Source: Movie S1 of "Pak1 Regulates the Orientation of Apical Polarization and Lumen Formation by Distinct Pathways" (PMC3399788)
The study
The authors grow Madin-Darby canine kidney (MDCK) epithelial cells in 3D gels, where single cells can proliferate into cysts (a layer of polarised cells around a lumen). Using a Tet-off system, they switch on myc-tagged active Pak1, or a version unable to bind PIX proteins, and examine polarity, lumens and cell behaviour.

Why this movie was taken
It is the uninduced control for matching movies of cells expressing the Pak1 mutants. Doxycycline is present, so the mutant is not expressed. Cells are in a collagen I matrix and imaged live by transmitted-light differential interference contrast (greyscale, no fluorescent marker), in a single panel. The caption gives 11 min between images (the methods say 10); the printed clock runs from 0 to 3819 min. The age of the culture at 0 min is unclear, as the text and a figure legend differ. No scale bar is evident in the sampled frames.

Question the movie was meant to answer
How do control cells in 3D collagen behave over time, in shape, size and movement?

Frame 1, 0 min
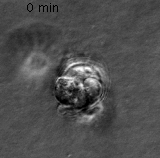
Kidney epithelial cells embedded in collagen I can build a hollow tissue from a single founder. In MDCK cultures generally, the founder divides, its daughters stay joined by E-cadherin junctions, and integrin contact with matrix, together with the laminin the cells lay down, tells them which side is basal. Apical membrane is then delivered to the cell-cell interface, where it opens a fluid-filled lumen. Pak1 acts downstream of Rac and Cdc42 on actin, myosin and adhesions, and binding to PIX helps bring it to adhesion sites, so excess activity could disturb shape, polarity or motility. Here doxycycline keeps the mutant off, so these cells set the baseline.

The cells have already formed a small, compact cluster, probably several cells from one founder, though aggregation at seeding cannot be excluded. Individual cells bulge as rounded lobes with clefts between them, one on the side being nearly spherical. Most of the edge is smooth, but ragged refractile material clings to one side, partly out of focus; blebs, a short protrusion or debris could look like this. No long protrusion reaches into the gel, which suggests cohesion outweighs invasion at this moment. No lumen can be clearly resolved; the refractile, granular cytoplasm of overlapping cells could hide a small one, and without markers polarity cannot be judged. A blurred neighbouring object, probably another cell or cluster, lies at a different depth.

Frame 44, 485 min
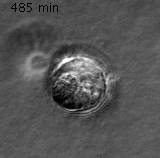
The cells are pulling together into a compact, nearly spherical cluster while still moving round one another. Clefts between lobes persist through about 158 min, then become shallower, and by 485 min a smooth arc bounds most of the group. E-cadherin adhesion coupled to cortical actomyosin would probably do this, by enlarging cell-cell contacts and tensing the outer surface. Between about 90 and 180 min the lobes swing together by roughly 45° clockwise as viewed, a partial turn of the group; the later movement is slower, mostly the other way, and uneven.

Rounding is not steady, since the outline turns angular around 406 min. A small refractile body sits at one flank from about 56 to 360 min, and the adjoining edge is drawn straight toward it around 270-300 min, so it may be an attachment that pulls on collagen, or trapped debris. After it goes, a short forked projection stands at this side from about 430 min and remains at 485, without any cell leaving.

The round body I called a bulging cell needs caution: it is seen inside the outline in every image from about 249 to 418 min, but not clearly at 485. That is long for a mitotic cell, so a vacuole or early lumen is also possible. No division is evident, and the cross-section is only about a tenth larger.

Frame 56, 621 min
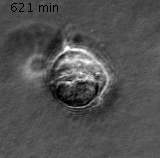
The cells keep rearranging inside a cohesive, nearly round cluster. Their most prominent internal boundary, probably a contact between cells or overlapping layers, slopes across the group at 508 min, then tilts and straightens to span much of its width by 598-621 min. Sliding contacts or partial rotation of the whole cluster could both do this; DIC shading exaggerates the contrast between the two halves, so it does not show two cell types.

The cells also renew their grip on the gel. The projection present at 485 min is gone by 508, the surface is smooth around 553-576 min, and a new projection appears elsewhere by 598 and is more distinct at 621. The outline turns angular again, consistent with local actin-driven protrusion and tension on collagen, though no cell leaves.

A small round body sits near the margin through 598 min; a rounded bump at the surface there at 621 may be the same structure. A bleb, vacuole or cell fragment is possible. No division or open lumen is evident.

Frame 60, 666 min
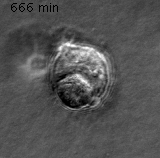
One cell, or a tight subgroup, is rounding up within the cluster while its neighbours fold around it. The internal boundary that spanned the group nearly straight at 621-632 min is arched by 644 and forms a clear dome by 655-666. Along the dome's flank, a thin strip at 632-644 min widens into granular cytoplasm by 666, as if a neighbour were sliding or spreading over it. Cortical tension in the domed body, with neighbours extending their contacts along it, would probably produce this. Partial rotation could contribute, and rounding before mitosis is possible, but no division is seen.

The new curve favours a real cell contact over merely overlapping layers. The projection into collagen lasts through this interval, broadening from a point to a blunt corner with short spikes at 666 min, which suggests a wider, still active grip on matrix. The marginal bump flattens around 632-644 min, then a rounded one is evident there again, more like a deformable bleb or lobe than a rigid fragment. No open lumen is resolved.

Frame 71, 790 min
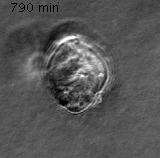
The rounded cell or subgroup is giving up its dome and merging back into the cluster, as its neighbours' contacts are rebuilt around it. The dome is still crisp at 689 min, becomes low and irregular by 711-723, and can no longer be followed by 745; by 790 several oblique boundaries cross the interior instead. Falling cortical tension with renewed cell-cell spreading would probably do this. Exit from mitosis would also fit a rounding this brief, but no chromosome plate, furrow or daughter pair is resolved, and cells turning out of the focal plane remain possible.

The cluster meanwhile lengthens along the axis from its gel-facing corner to the opposite pole, and its outline is larger by 790 min. Spreading, reorientation or growth could each contribute. The spiky corner becomes a broad cap by 723, briefly sharpens at 745, then smooths, so the cells keep remodelling this edge while staying together. The marginal lobe flattens around 745-768, then a ruffled bump protrudes there at 790, supporting a deformable cell surface.

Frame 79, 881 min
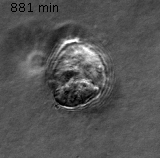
The cells are segregating a cap of cytoplasm at the pole opposite the gel-facing corner, and the group is compacting again. Oblique boundaries still cross the interior at 802 min; a ragged contact marks off a granular cap by 824-836, and this becomes a crisp arch by 870-881. Actomyosin tension in the capped cell or cells, with neighbours resealing around them, would probably do this. An arch forming again makes repeated reshaping, or turning of the cluster, likelier than mitotic exit for the earlier dome; no furrow or daughter pair is seen.

A refractile granule near the flank shifts toward the gel-facing corner between 802 and 870 min while the cap stays at its pole, so the cells seem to move past one another, not as one rigid body turning in plane. The outline shortens by 881, so the earlier enlargement was at least partly reversible spreading or reorientation.

The flank bump retracts by about 847, and a smaller one appears near the cap from 836, consistent with transient blebs. The gel-facing edge keeps its short spikes.

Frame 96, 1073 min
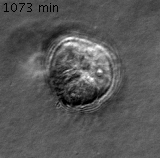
The cells keep exchanging contacts while the cluster becomes broader and rounder. The crisp cap boundary breaks up by 915 min, partly re-forms as a small arch at 971, and a granular rounded region occupies the same pole through 1073. Repeated cycles of cortical tension and respreading probably reshape this region, though cells moving through focus would look similar. The extra width, with length little changed, fits flattening or reorientation as well as growth; no division is resolved.

The opposite corner rounds by 949, sharpens at 1005 and smooths again by 1073, while a small flank bump at 1005 retracts. Beyond the cap, faint streaks radiate into the gel from about 971 onward, suggesting that cells pull collagen fibres into line without leaving the group.

A round refractile body persists near the flank, perhaps a vacuole; darker hollows at 1005-1039 do not become a clear lumen. The small structure beside the cap stays in place, so an attached fragment or stable protrusion is likelier than the transient bleb I proposed.

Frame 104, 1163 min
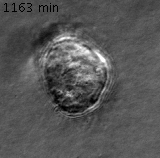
The cells are dissolving the contact around the polar cap again and mixing its contents back into the cluster. The boundary sharpens into an arch at 1084 min, but by 1107 it has broken into granular cytoplasm, and by 1163 only short, mostly transverse contacts cross the interior. A relaxing cortex with spreading neighbours would probably do this in tens of minutes; cells moving through focus could also contribute. No furrow or daughter pair appears.

The refractile body stays near the same flank while the contacts change, arguing against a large in-plane turn of the whole cluster here and favouring local rearrangement. Its persistence fits a vacuole better than a passing bleb.

The gel-facing corner peaks at 1084, becomes ragged at 1107, then rounds by 1152, as if the cells extend and then release a grip on collagen. The cluster ends longer, with the cap pole pushed outward, and the streaks in the gel there remain. This could be growth, but earlier lengthening reversed. No open lumen is resolved.

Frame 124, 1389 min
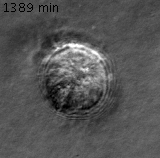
The cells begin to turn together as one body. Until about 1232 min the refractile body still sits at its flank while contacts change around it, but from roughly 1265 min the cytoplasm streams anticlockwise as viewed, at about 5-6° per image (near 30° an hour), so the cells swing through some 60° by 1389 min while the nearby gel stays still. Cells that have aligned their crawling direction and remain joined by junctions would probably do this, slipping over the collagen rather than twisting it. Coherent rotation is also described in other epithelial clusters, such as mammary acini (PMC4686989).

The group meanwhile draws back toward a near-sphere, so much of the lengthening seen at 1163 min was reversible reshaping; its cross-section changes by only about 2%. It shortens and rounds by about 1242 min, turns angular by 1310-1355, then recovers an almost circular outline by 1389. The edge opposite the former cap flattens toward an oblique shoulder at 1355 and relaxes within about half an hour, and no cell leaves.

Long oblique boundaries at 1276 give way to fine transverse ones at 1310, and by 1389 short streaks fan out around the middle. Turning contributes to these changes of slope. Cells tapering toward a shared centre could look like the fan, but overlapping layers could too. No open lumen or division is resolved. The flank body is lost after 1232 min, and the fragment beside the old cap after about 1300.

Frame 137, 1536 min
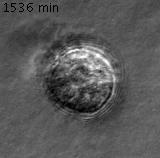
The cells keep turning together, anticlockwise as viewed, through about 70° in this interval, with the inner and outer parts of the cluster moving at similar rates of 5-6° per image. Much of the reordering inside is therefore contacts being carried round, although the pattern also blurs from image to image, so cells still slide or fold against one another and may move through focus. Shared crawling over the collagen by cells held at their junctions would probably drive it.

The central fan is already patchy at 1412 min and cannot be followed by 1468, which weakens my suggestion of tapering around a forming lumen. A thin oblique boundary crosses one half by 1491 and breaks up by 1514, and at 1536 a ragged boundary reaches the flank while a small, dark-centred arch sits nearer the opposite side. The arch could be a rounded cell or a hollow, but one appearance does not establish a lumen, and no division is resolved.

At the surface, the cells raise a pointed corner at 1412, shift it toward the blurred neighbour by 1435, then flatten it into a broad shoulder by 1468. The shift follows the sense of turning, so the corner may be carried by the moving cells before cortical tension smooths it. The cluster broadens meanwhile but is more compact by 1536, so lasting growth is still not evident.

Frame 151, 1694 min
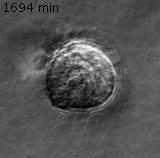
The cells go on turning anticlockwise as one body, now at about 6-7° per image, so they pass through roughly a quarter turn between 1536 and 1694 min. The gel around them does not rotate, so the cells probably crawl along it with a shared direction while their junctions keep the ball together.

From about 1559 to 1638 min the outline stays almost circular, as well-joined cells under cortical tension would give. A small bump appears at 1672 and becomes a blunt corner by 1694, while the surface beside it flattens and draws inward and the opposite side moves outward. A speck in the gel just beyond that side seems to shift with it, whereas a distant one hardly moves, so the cells may also deform nearby matrix through adhesions or pressure. The cross-section changes by only about 2%, so this is reshaping rather than growth.

Inside, the dark-centred arch cannot be followed after 1536, making a stable lumen there less likely, though the turn would also have moved it. Small round profiles near the advancing edge at 1672, perhaps vacuoles or nuclei, are indistinct at 1694, when oblique streaks cross the interior. No division is resolved.

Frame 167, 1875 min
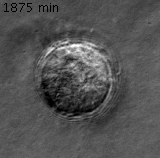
The cells turn fastest here, about 7-8° per image or close to 40° an hour, carrying the cluster through nearly a third of a revolution anticlockwise. They also release the collagen-facing corner, and the group is rounder than at earlier times. The flattened surface beside the old corner bulges outward by 1728-1751 min and joins a nearly circular edge by 1785; a brief angle at 1841 is largely smoothed by 1875. Weak, short-lived local holds and shared cortical tension would suit a ball of cells that slides round inside its gel pocket.

The cross-section is about 13% larger than at 1694 min, more than the image-to-image scatter, so the cells are probably growing or dividing as well as reshaping; a focal change could add to it.

The group edges toward the site of its blurred neighbour. The nearby gel speck moves in the same direction relative to a distant one, supporting matrix deformation by the cells. The neighbour itself fades from 1728 and cannot be followed by 1875; movement in depth, overlap by the cluster or focal drift could explain that, and no fusion is seen.

Inside, fine transverse contacts at 1751 give way to an oblique ridge at 1785, and a similar ridge at 1841 breaks up by 1875. Turning accounts for part of this, continued cell rearrangement for the rest. No lumen or division is resolved.

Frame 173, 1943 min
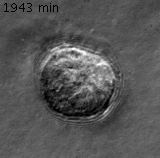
The cells draw in one stretch of the cluster's surface while the whole group keeps turning, and they carry the flattened stretch round with them. It begins to show by 1898 min, is clearly oblique by 1909-1932 and dips slightly inward at 1943, next to a rounded shoulder; over those 45 min it moves about 45° anticlockwise along the margin, in the same sense as the cells inside, which turn about 7° per image. A dip that moves in the turning sense probably belongs to the cells, as a local actomyosin contraction or a shallow cleft between two of them, and not to a fixed hold in the gel.

The cluster becomes somewhat wider and shorter with only about 3% more cross-section, which fits reshaping rather than growth. The shoulder closes most of the gap to a speck in the gel just beyond it. The speck shifts only slightly, so here the cell surface moves past the matrix.

Inside, oblique streaks give way by 1943 to a finer, branched boundary arching over a dark, faintly striated region, while granular cytoplasm fills the shoulder. Turning brings some of this into place, and cells sliding into the shoulder could add to it. No lumen, furrow or daughter pair is resolved.

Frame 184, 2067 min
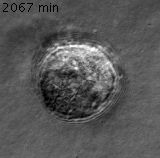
The cells relax the indented stretch of surface and pull the cluster back toward a sphere while they continue to turn together, about 6° per image and nearly 70° in all. The dip at 1943 min was thus a passing contraction or shallow cleft, not the start of a split. That margin is nearly straight at 1966, still slightly angular at 1988 and smoothly convex by 2011. Renewed cell-cell spreading under shared cortical tension would probably do this. The dip stops moving round with the cells once it starts to fill, so new cells may be passing beneath that stretch. The nearby flank draws in meanwhile, leaving an oblique edge by 2067; overall size rises only about 4%.

Inside, the branched boundary shortens by 1966 and is lost by 1988. A small rounded profile then appears near the middle, close to the axis of the turn, and is bordered by a dark arc at 2011-2022. A nucleus, vacuole or small lumen could look like this. A round profile nearer the shoulder at 2045 may be the same or another structure, and neither is clear at 2067. That argues against a stable lumen, although focal movement could hide one. No division is resolved.

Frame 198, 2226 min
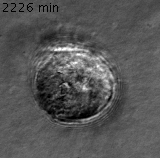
The cells hold the cluster almost round and keep it turning steadily, about 6° per image and some 85° anticlockwise over this interval, with inner and outer zones moving together like one body. An oblique flank fills out and the outline is nearly circular from about 2124 to 2169 min. One broad side starts to flatten at 2203 and is nearly straight by 2226, when a shallow notch marks the edge on the opposite side. Local actomyosin tension would probably flatten the side, and the notch may be a cleft between two cells. Overall size rises only about 3%.

Inside, an oblique boundary is suggested at 2090, arches across much of the group at 2124, and is reduced to short streaks by 2146; turning and contact rearrangement both contribute. A refractile body stays near the middle through 2203. It lies close to the axis of the turn, where little movement is expected, so its fixed place is consistent with the rotation around it. By 2226 a small arched profile lies close to its position, with another refractile patch beside it. Vacuoles or a small nascent lumen are possible, but none is established, and no division is resolved.

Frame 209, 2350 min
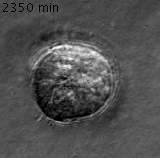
The cells bring their rotation almost to a halt. They still turn about 6° per image at 2226-2300 min, slow through about 2305-2340, and move only about 1° per image by 2350, ending roughly one and a half turns made since about 1265 min. As the turn fails, one flank straightens by 2305, the neighbouring pole bulges, and short refractile streaks stand in the gel beside it, one lengthening into a thin rod by 2339 and shortening by 2350. Changes that fast favour thin cell protrusions over collagen bundles. New, firmer attachment to matrix could have stopped the crawling, but the order in time does not prove it.

The side tightened at 2226 buckles into a shallow bump and dip at 2248, then becomes smoothly convex by 2282-2327, as expected if local actomyosin tension falls. The opposite notch closes by 2271, so it was a transient cleft or indentation. Overall size rises about 3%.

Inside, the small arch briefly resembles a closed ring at 2248, becomes a solid-looking refractile body by 2282-2305, and fades into granular cytoplasm by 2350. A vacuole changing shape or depth fits better than an expanding lumen. It keeps its place because it lies near the axis of the turn. An oblique contact appears at 2305-2327, and an angular boundary frames the area by 2350. No division is resolved.

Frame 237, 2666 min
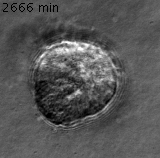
The cells no longer turn: the group creeps only about 20° further, nearly all before 2500 min, and then holds its orientation, so the same contacts can now be followed for hours. They stay one cohesive cluster but replace the round outline of 2350-2406 min with a more angular one. A peak rises on the side toward the old neighbour's site by 2508, sharpens by 2565 and is blunter at 2666. The opposite flank straightens by 2610 and is wavy at 2666, beside a corner that has advanced toward the small streaks in the gel. Protrusion and adhesion to collagen, with actomyosin tension between the anchor points, would probably do this, and firmer anchorage would also fit the end of rotation.

The cross-section grows by about 12%, in a nearly steady rise, so growth, most likely by cell division, is probable although no division is resolved.

Inside, the cells build an oblique contact across the middle at 2610 and lose it by 2666. A refractile patch is seen in much the same region from 2406 through 2666, although its tilt and shape vary, in keeping with the halted turn. A vacuole or small lumen could look like this, but it does not steadily enlarge.

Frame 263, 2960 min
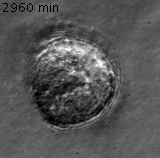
The cells let go of the angular corners and round the cluster up again. The peak toward the old neighbour's site sharpens at 2712 min, blunts by 2768 and joins a smooth arc by 2813-2858, while the wavy flank opposite fills out. Loosened collagen adhesion under shared cortical tension would probably do this. The cluster is again slightly taller at 2960, but the doubled, softer contour on one side means focus or thickness has also changed, so growth remains unproven.

Inside, the refractile patch I read as a possible vacuole or small lumen now looks more like part of a cell contact: it lengthens into an oblique strip at 2712, is compact again at 2858, then becomes a ragged boundary by 2915-2960. Beside it, a dark region recurs from 2712 onward, broken into patches at 2858 and tapering between two refractile borders at 2960. It could be a fold between cells or an early lumen, but it has no smooth, closed wall and does not steadily expand. No division is resolved.

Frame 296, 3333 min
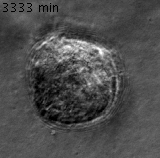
The cells take apart the contact framing the dark central region, which argues against the early lumen I considered at 2960 min. Its tapering end is capped by a curved refractile border at 3028, leaving a smaller rounded area by 3141. The border forms a V at 3209, and by 3277-3333 only granular patches and short streaks remain. A fluid-filled lumen would be expected to keep a smooth wall or enlarge; sliding or folding contacts fit better, although focal shifts could contribute. The cluster as a whole does not turn, so these are local changes.

The surface stays fairly round through 3141, though with a lasting low bulge near the former gel streaks and a flatter flank beside it. The margin next to that bulge straightens by 3209 and the side toward the old nearby gel speck by 3277. By 3333 the cluster is squarer, with a small peak beside a flattened edge on the side toward the old neighbour. Local actomyosin tension between collagen adhesions would probably do this. The cross-section is about 7% larger, so modest growth is likely. A tiny spike on one flank keeps nearly the same place from 3028, close to where a gel speck lay before the cluster widened, which makes trapped matrix at least as likely as a long-lived anchor. A thin rim there at 3333 could be a flattened cell edge or an optical fringe. No division or departing cell is resolved.

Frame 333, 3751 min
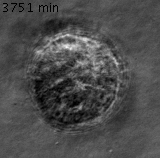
The cells soften the corners of the squared cluster without turning it, a further round of local hold and shared tension. The flank facing the old nearby gel speck is straight at 3469 min and slightly indented beside a corner at 3548, then fills out by 3616-3683; by 3751 a low peak remains on the side toward the old neighbour. The outline does not become a full sphere: the low bulge near the former gel streaks and the flatter flank beside it keep their places, so part of the shape is held steadily, probably by adhesion or by the surrounding collagen. The tiny flank spike persists too, whereas the thin rim loses its dark gap by 3469, so it was not a lasting flattened cell. The cross-section ends about 5% larger, but new gel specks have come into focus, so growth over this interval alone stays unproven.

Inside, the cells build a chevron-shaped contact at 3548 and lose it by 3616. A short central streak at 3683 is followed at 3751 by a star-like meeting point with arms running outward. Several cells probably converge there. In other MDCK cysts such a point can precede a lumen, but a similar fan at 1389 dissolved. No open lumen or division is resolved, and no cell leaves.

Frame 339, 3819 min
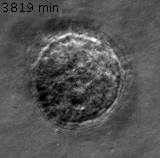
The cells dismantle the star-like meeting point within about 20 min, so it was a passing arrangement of contacts, like the fan at 1389 min, and not a stable site for a lumen. The star loses arms by 3762 min, becomes an oblique strip by 3774-3785, and then a steeper, shorter streak by 3796-3808 that is faint at 3819. Neighbours sliding along shared junctions probably do this, although the fading gel specks show that focus shifted too. A small round profile above the streak at 3808, perhaps a nucleus or vacuole, is indistinct one image later.

At the surface, shared cortical tension probably smooths the low peak and the shoulder beside it into an arc by 3796-3819. The tiny flank spike remains, consistent with a lasting anchor or trapped matrix.

In this movie, then, the uninduced cells stay cohesive and enlarge their cluster about threefold in cross-section. They first reshape and move past one another, then turn together as one body for about 18 h, then stop and hold their orientation while contacts and matrix grip still change locally. No departing cell, resolved division or established lumen is seen; hidden ones cannot be excluded without markers.

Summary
Kidney cells held together by junctions can behave as one tissue, growing, turning and stopping together. E-cadherin contacts and shared cortical tension probably keep these cells together, as in other MDCK cultures. The group starts as a few rounded lobes with clefts (0 min) and compacts by 485 min. Until about 1250 min the cells move past one another, raising domes (666, 881 min) and strong corners against the collagen (621, 745, 1084 min).

From about 1265 to 2340 min the cells turn together, anticlockwise as viewed, at 5-8° per image or roughly 27-42° an hour, about one and a half turns in 18 h. Inner and outer parts move alike while the surrounding gel stays still, so the cells probably crawl over the matrix in a shared direction. The outline is roundest in this period. The turn then stops within about an hour and does not resume; the cells keep their orientation to 3819 min, with a lasting low bulge and a flatter flank, while contacts such as a star (3751 min) still form and dissolve.

I often called growth unproven over short intervals. The whole series shows it: the cross-section rises almost steadily from about 600 min and ends about three times its starting size. Divisions are likely but were never resolved, and no lumen was established.

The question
The movie answers the question well for one cluster. Control cells stay in one compact, fairly smooth, roughly spherical group (0, 1694, 2350, 3819 min). It becomes about 1.7 times as wide, or about five times the volume if near-spherical; edge haloes and focus shifts add error but are unlikely to explain the trend. Movement has three phases: uneven rearrangement, coherent rotation, and arrest with slower local change. The group also shifts through the gel by about a fifth of its width toward its spiky corner (485 to 1073 min) and mostly back by 2226 min. Sharp corners come and go (1694 against 1875 min; 3548 against 3683 min), and no cell leaves. Cell number, polarity, lumen state and turning about other axes stay unresolved without markers. There is no scale bar, and the effect of Pak1 needs the matching induced movies.

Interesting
1. The cells rotate as a body and then stop. Coherent rotation is reported in other epithelial clusters such as mammary acini (PMC4686989). Thin protrusions appear at the surface as the turn fails (2271-2339 min), so firmer matrix adhesion may arrest it. Rotation and arrest: sure; cause: unsure. Image paxillin and laminin live, and block Rac, β1-integrin or myosin during the turn.

2. The cells enlarge the cluster for over 50 hours without a resolved lumen; the star at 3751 min dissolves by 3774-3785. MDCK II cells cultured for 3 days in collagen I have been found with single lumens (PMC4231087), so a small one may be hidden here, or hollowing may follow later. Growth: sure; absence of a lumen: unsure. Test with a nuclear reporter and live podocalyxin, then fix and stain at intervals.

3. The cells expand toward their blurred neighbour, which is visible at 0 and 881 min, partly overlapped at 1694 and gone by 2350. They may have absorbed it, or covered it at another depth. Low confidence. Differently labelled founders and z-stacks would tell.

